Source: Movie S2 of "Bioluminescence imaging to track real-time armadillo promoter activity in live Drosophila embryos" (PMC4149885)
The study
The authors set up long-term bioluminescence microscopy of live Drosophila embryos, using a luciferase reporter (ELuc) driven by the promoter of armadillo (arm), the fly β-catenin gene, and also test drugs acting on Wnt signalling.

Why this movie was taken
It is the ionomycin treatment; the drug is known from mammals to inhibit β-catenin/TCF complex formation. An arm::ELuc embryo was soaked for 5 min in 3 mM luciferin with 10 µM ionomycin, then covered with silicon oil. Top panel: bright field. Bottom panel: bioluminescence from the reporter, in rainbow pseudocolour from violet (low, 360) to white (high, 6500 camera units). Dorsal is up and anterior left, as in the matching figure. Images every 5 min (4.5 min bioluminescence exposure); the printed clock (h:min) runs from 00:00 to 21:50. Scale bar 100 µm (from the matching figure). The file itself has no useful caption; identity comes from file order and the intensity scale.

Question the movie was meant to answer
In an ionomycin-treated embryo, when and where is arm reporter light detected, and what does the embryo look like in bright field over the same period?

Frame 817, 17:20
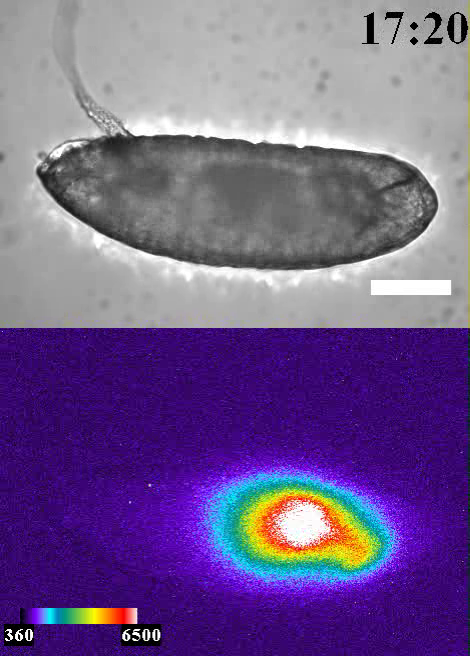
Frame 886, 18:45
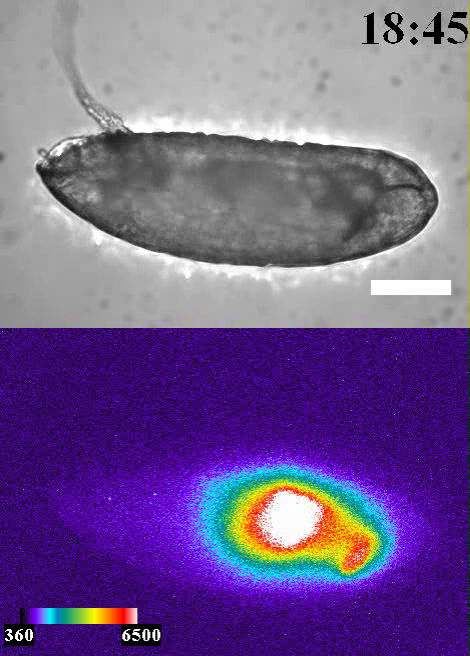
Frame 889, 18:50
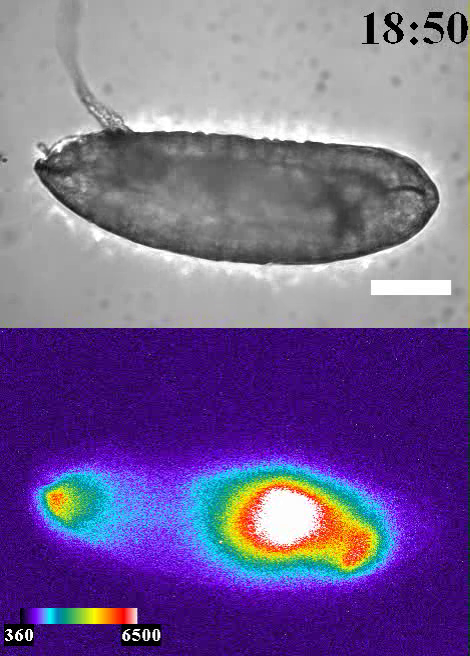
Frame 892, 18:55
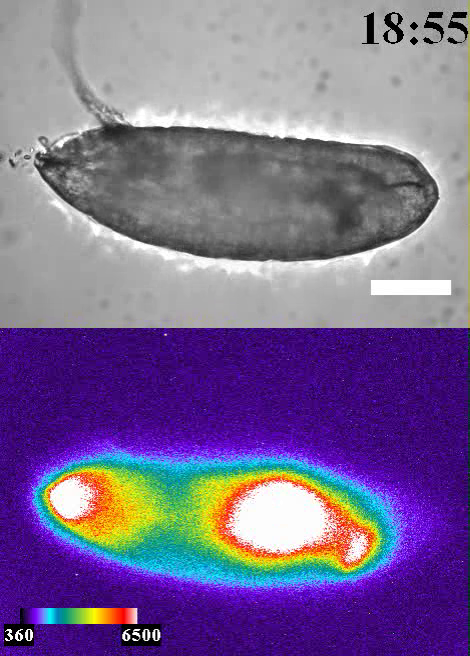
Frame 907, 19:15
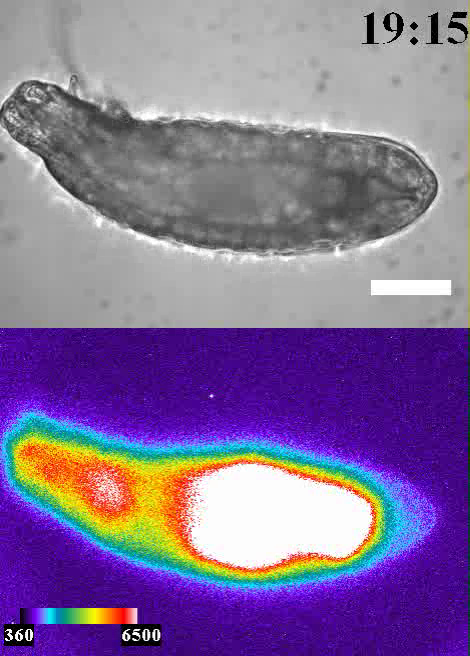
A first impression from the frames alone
Head light appears within one exposure and spreads through the body before the head emerges. Seen: at 18:45 the head has only a faint glow. At 18:50 its tip is near 5,000 units. At 18:55 it exceeds the scale, the mid-body fills in and both posterior sources enlarge. Droplets outside the tip are obvious only at 18:55, so the light step comes no later than visible leakage. The head emerges at 19:00. Inference: arm transcription plus ELuc synthesis should not give such a step, so ELuc was probably already present in the head and lacked oxygen or luciferin. The vitelline membrane may be the barrier. Its rupture, or swallowed fluid, could admit luciferin held in the chorion layer or dissolved oxygen. If so, the reporter reads permeability at this time, and the earlier dark head says little about arm expression. The notes report a similar event in a Movie S1 embryo, so it is probably not ionomycin-specific.

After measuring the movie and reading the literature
Head lights up as the eggshell tip changes
In all three fly embryos that hatch in these movies, the head goes from dim to bright within two 5-minute images, starting in the same image in which the front of the eggshell visibly changes, which fits a barrier opening to the light-making chemical (or oxygen) better than a gene switching on, although that cause was not tested.

What is untested comes first: no lysate, dye, oxygen control or constitutive luciferase exists here, so the cause below is inference. The event is measured.

A Drosophila embryo hatches by pushing its head through the front of its shell. In the ionomycin movie the head stays within 34-45 units of background from 18:25 to 18:45, little more than glowing gut might scatter. It is 1944 at 18:50, and its tip reaches the 6500 ceiling at 18:55; the head is out at 19:00. Background does not change.

Both untreated embryos of Movie S1 do the same, 10-20 minutes before the head is out, so 3 of 3 hatching embryos show it and ionomycin is not needed. In each, the step interval has the largest head-light rise and the largest bright-field change just outside the tip of all 51, 63 and 80 late intervals compared; earlier large tip movements brought no such light. By eye, a particle appears, the inner contour moves into the cap, or an outer layer lifts off. Light and shell change share one 5-minute interval, so neither is shown to come first.

The paper reads this light as arm expression and suggests arm helps hatching. Fig 1a panel 9 and Fig 5d are the first exposure of the step, Fig 1b panel 9 the second.

I favour ELuc already present and starved until the front barrier opens: 0.7 for access in general, 0.5 for luciferin. Supporting it, the two untreated heads glow earlier and lose that light with half-times near 8 and 17 minutes, faster than the 2 h to 2 days known for firefly luciferase in cells (transfer to ELuc is assumed). The one BIO egg is lit from time zero, front first, without developing.

Four facts pull the other way. The ionomycin head never glowed earlier, so stored ELuc is not seen there. In both untreated embryos saturated area fell in the first bright exposure and rose only in the next. The posterior source in the main movie also lagged. And the BIO egg has a 1.4-fold posterior jump with a local bright-field shift and no hatching, so movement can accompany a modest rise, though not the ~40-fold one here. Oxygen, swallowing as route, and shifting glowing fluid remain open.

That luciferin supply can govern luciferase light is known in cells (PMC5117186). What is left as new is the time lock to the shell in 3 of 3 embryos, which weakens, without disproving, a published expression claim. Head lysates with saturating luciferin before opening would decide it.

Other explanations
1. New arm transcription in the head (authors' reading). For: arm-driven light occurs in the head earlier in 2 of 3. Against: dim to ceiling in two exposures, locked to the shell change in 3 of 3. 0.08 as main cause.
2. Oxygen rather than luciferin. For: body light declines before hatching in both S1 embryos and recovers after; a reversible dip near 16:50 in the main movie (hind 3858 -> 1429 -> 3752; organ movement may contribute). Against: gut glows while the head is dark, so the limit would have to be head-specific. 0.2, inside the 0.7.
3. Swallowed luciferin-bearing fluid. For: head-first order; larvae were selected by feeding luciferin. Against: no mouth source resolved. A route, not an alternative.
4. Optics or movement. For: S3's 1.4-fold posterior jump goes with a bright-field shift. Against: head signal rises ~40-fold (45 -> 1944) with the head still inside; earlier large tip movements gave no such light. 0.04.
5. ELuc or glowing fluid moving forward, or ATP/pH change with hatching effort. Not excluded; the fall in saturated gut area in the first exposure (S1, 2 of 2) is compatible with fluid shift or compression. 0.15.
6. Gain, splice or display change: background 699 -> 703 across the step. Excluded.

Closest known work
Nearest opened: PMC4149885 (source): same event, read as arm expression. Nearest in mechanism, opened in passages: PMC5117186: in mammalian cells luciferin supply, not only enzyme, sets light; Fluc half-life 2 h to 2 days. Same principle; no embryo, eggshell or step. Left as new: the time lock between the published head signal and the shell-tip change in 3 of 3 embryos, and the access reading of it.
PMC10721803 (opened, passages): D-luciferin has low tissue permeability; fed adult flies, no embryos. PMC4736026 (opened, passages): muscle, tracheal gas-filling and shell tearing before hatching; no luciferase.
Abstract only: PMC4161938 (luciferin transport limits light in cells), PMC10697589 (vitelline membrane as dye barrier), PMC7746254 (waxy larval cuticle blocks substances).
Nine searches found no hatching-linked luciferase step in Drosophila; older papers outside the open collection were not searched.

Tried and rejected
Gain or display change: background flat. False step from held frames: two real exposures carry it. Body-wide spread as a front: saturation and scatter prevent it. Light before leakage: same interval. Coincidence with ordinary movement: step interval ranks first for both measures in 3 of 3, and earlier large movements had no matching light. Two brief head-peak jumps in S1 dorsal (frames 861, 885) are small spikes: 4 and 8 pixels above 3000, mostly removed by a median filter, median unchanged. S3's posterior jump goes with a local bright-field shift; its cause is unresolved.

